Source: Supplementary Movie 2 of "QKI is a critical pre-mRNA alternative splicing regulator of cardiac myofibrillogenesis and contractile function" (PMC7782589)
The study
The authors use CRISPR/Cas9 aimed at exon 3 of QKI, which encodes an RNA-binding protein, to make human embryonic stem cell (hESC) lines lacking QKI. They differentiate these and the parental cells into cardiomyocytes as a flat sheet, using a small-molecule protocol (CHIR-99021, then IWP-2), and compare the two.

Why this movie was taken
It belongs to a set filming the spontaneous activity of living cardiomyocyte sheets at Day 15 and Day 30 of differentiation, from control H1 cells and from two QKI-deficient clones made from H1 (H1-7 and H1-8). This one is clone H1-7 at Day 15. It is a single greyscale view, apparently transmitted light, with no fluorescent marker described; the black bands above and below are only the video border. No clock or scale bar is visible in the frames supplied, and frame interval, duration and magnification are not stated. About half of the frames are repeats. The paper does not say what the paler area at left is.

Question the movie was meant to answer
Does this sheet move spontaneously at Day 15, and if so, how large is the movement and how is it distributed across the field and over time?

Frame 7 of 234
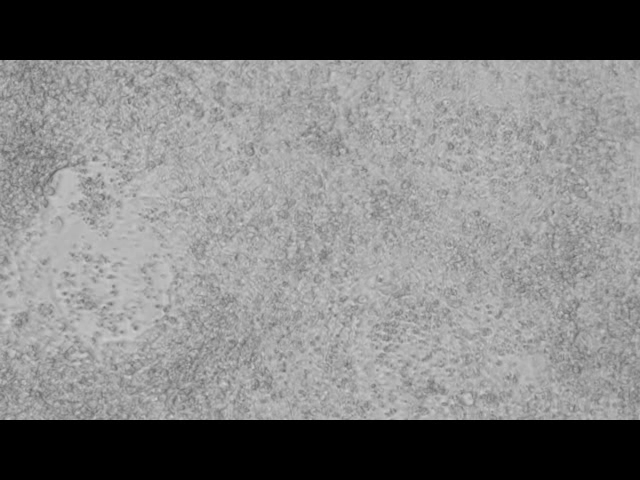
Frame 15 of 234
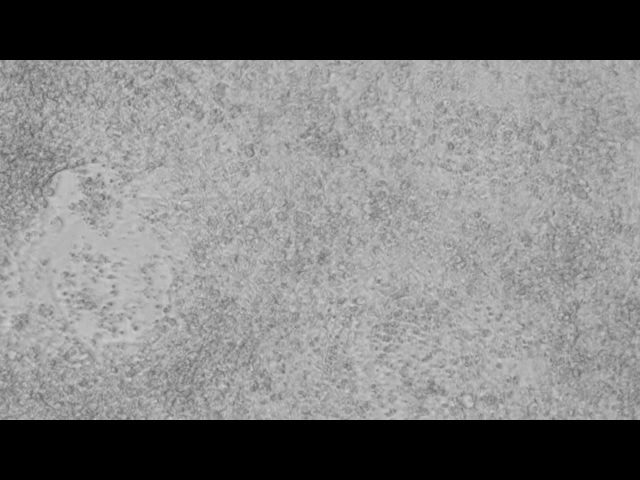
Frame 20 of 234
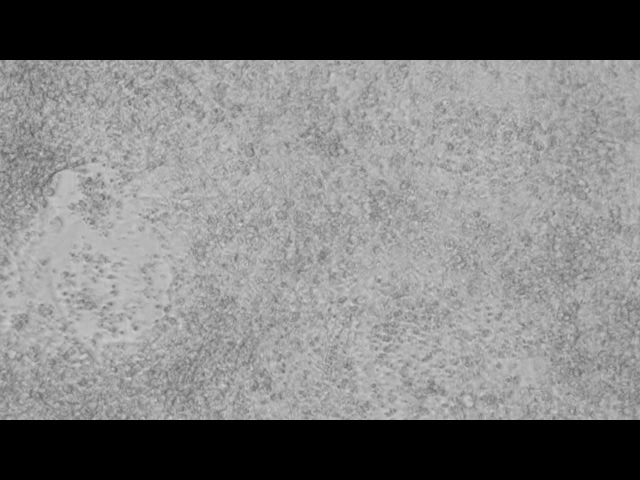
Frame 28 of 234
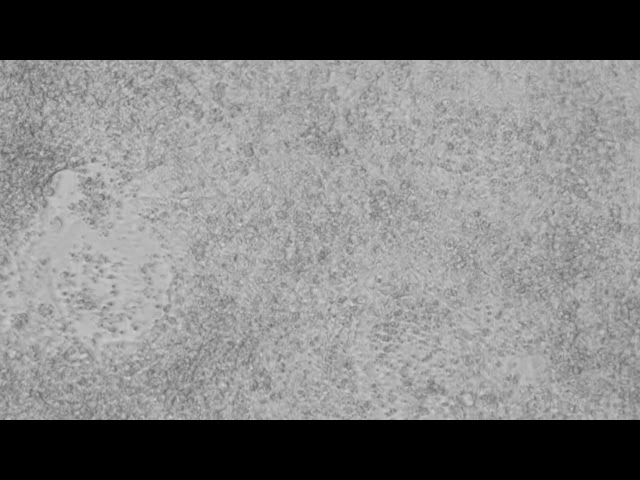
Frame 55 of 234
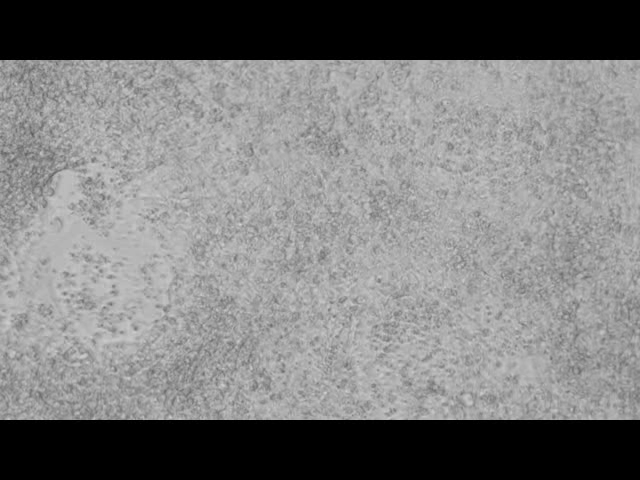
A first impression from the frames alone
Each beat splits into two contractions separated by a large, fixed part of the cycle. Seen: in the first beat, displacement starts near frame 2, but the abrupt changeover comes only at frames 13-15. Later beats repeat this (about 31 then 41-44; 170 then 180-183; 196-198 then 206-212). The kymograph shows the same sequence as long plateaus ending in sharp steps near 15, 41-44, 70, 97, 124, 154, 180 and 208. The lag is therefore roughly a third to nearly half of the 28-frame cycle. Established: propagation through a well-coupled cardiac sheet normally takes a small part of the beat interval. Inference: the delay looks too long for simple passive transmission of force. It could be very slow conduction, two phase-locked pacemaker sites, or a circulating (re-entrant) wave, since some region is active during most of the cycle. Tissue outside the field pulling first is a simpler alternative.

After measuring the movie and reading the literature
Heart-cell sheet shortens in two alternating zones
In one movie of a weakly beating QKI-deficient heart-cell sheet, one zone snaps shorter once per beat and other zones shorten about half a beat later, in all seven complete cycles; whether those later zones contract on their own or are moved by their neighbours was not tested by calcium or voltage and cannot be settled from this movie.

What is missing comes first: no calcium, voltage or pacing test exists, so the cause is open.

The motion itself is real. The H1-7 Day-15 sheet moves by about a pixel with a stable period of 27.75 frames. Once per cycle tissue right of the paler area shortens abruptly, by up to about 2.5%, and the upper right edge follows 2-5 frames later. Right-middle tissue is stretched at that moment, then shortens, with an extra step 13-16 frames after the snap in 7 of 7 complete cycles. Counted as the first reader did, this leads the next snap by 13-16 frames, 45-55% of the cycle, or 31-45% from its minimum. A shortening focus moves up and left in each of those beats, and even and odd beats agree to half a frame. Most spots shorten once per cycle, and the kymograph plateaus are partly repeated frames.

Opposite movement alone proves little, because a contracting zone stretches its neighbours. Late shortening is not special to this movie: it occurs in 45 of 98 tiles here, 50 of 98 in H1-8 and 20 of 98 in the QKI5-rescued sheet. In H1-8, 49 of 50 fit simple recoil; here 12 of 45 do. That contrast, the moving focus, and the right zone's re-lengthening before the next snap favour activation at another phase. However, recoil also failed for all 20 off-phase tiles in the rescued sheet, whose displacement is 95% one mode, so failure is not proof of active contraction. The central zone here is fitted passively (R2 0.90), and two H1-8 zones were not fitted. Published monolayers on rigid plastic show delayed, multiphasic motion despite identical action potentials. I put late activation at 45% and mechanical heterogeneity at 40%. Slow conduction, locked pacemakers and re-entry cannot be separated, and no rotor was demonstrated.

What sets this field apart is that it never rests: strain rate stays above 28% of peak, whereas H1-8 is below 20% of peak for 27% of its cycle and the rescue for 9%. This is one field of one clone. H1 could not be strain-mapped, and nothing here assigns the behaviour to QKI loss.

The paper labels the mutant sheets 'weak and asynchronous'. Fig. 2 plots longer local excitation-contraction delay in H1-8 at Day 30; Fig. 8 shows only staining. I found no lag, zones or propagation in the passages and supplements searched. The result is a measured instance of the asynchrony the authors named, and a reason to map calcium in this line.

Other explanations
1. Near-simultaneous excitation with unequal force, attachment and relaxation, stronger zones stretching weaker ones. About 40%. For: PMC9299844 (opened) reports multiphasic, delayed motion on rigid plastic despite identical action potentials; right zone is stretched about 1% when mid-left snaps; late shortening overlaps relaxation of the upper right edge; off-phase shortening occurs in H1-8 (50 of 98 tiles, 49 fitting recoil) and even in rescued cells (20 of 98). Against: front repeating in 7 of 7 beats, re-lengthening, 33 of 45 tiles not fitting simple recoil, though that test is not specific.
2. Pull from tissue outside the field. About 10%. For: lower-right and edge zones border the frame. Against: focus is interior and moves inward.
3. Compression or held-frame artefact. Under 5%. For: half the frames repeat and holds exaggerate abruptness. Against: even/odd agreement of 0.5 frame; still sheet gives 0.04-0.05 px.
Within the favoured class, slow conduction, two locked pacemakers and re-entry cannot be separated: beat interval is nearly constant.

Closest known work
Nearest: PMC9299844 (passages opened): hiPSC cardiomyocyte monolayers on rigid substrates show multiphasic, delayed regional motion despite identical action potentials. Same: out-of-phase regions in a sheet. Left as new: a roughly half-cycle lag with a repeating moving focus in one QKI-deficient field; its cause is untested.
PMC7511828 (passages opened): motion vectors in hiPSC sheets; contraction starts at several sites and does not follow electrical order; centre may be passively stretched. Differs: normal cells, synchronous beating.
PMC4452796 (passages opened): neonatal rat monolayers on glass show spontaneous re-entry with slow regions, period about 255 ms, by calcium mapping. Differs: calcium evidence, rat.
PMC7070090 (abstract only): circulating re-entry in hiPSC tissue rings.
PMC10202634 (abstract only): cardiac QKI knockout mouse; contractile splicing.

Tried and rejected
Single-rotor search: 13 scattered singularities, inconclusive. Free-sign lagged regression: overfits, not used. Sign-constrained recoil test: separates H1-7 from H1-8 but fails in the synchronous rescue (0 of 20 tiles), so not decisive. Single-mode share of displacement (70% H1-7, 52% H1-8, 95% rescue, 94% H1) was considered as an asynchrony score, but strain gives a different order (59%, 84%, 87%; H1 not measured), so it does not rank the mutants. H1 Day 15 tracking failed first and then gave 27 usable tiles. Maximum-speed maps miss the second zone.

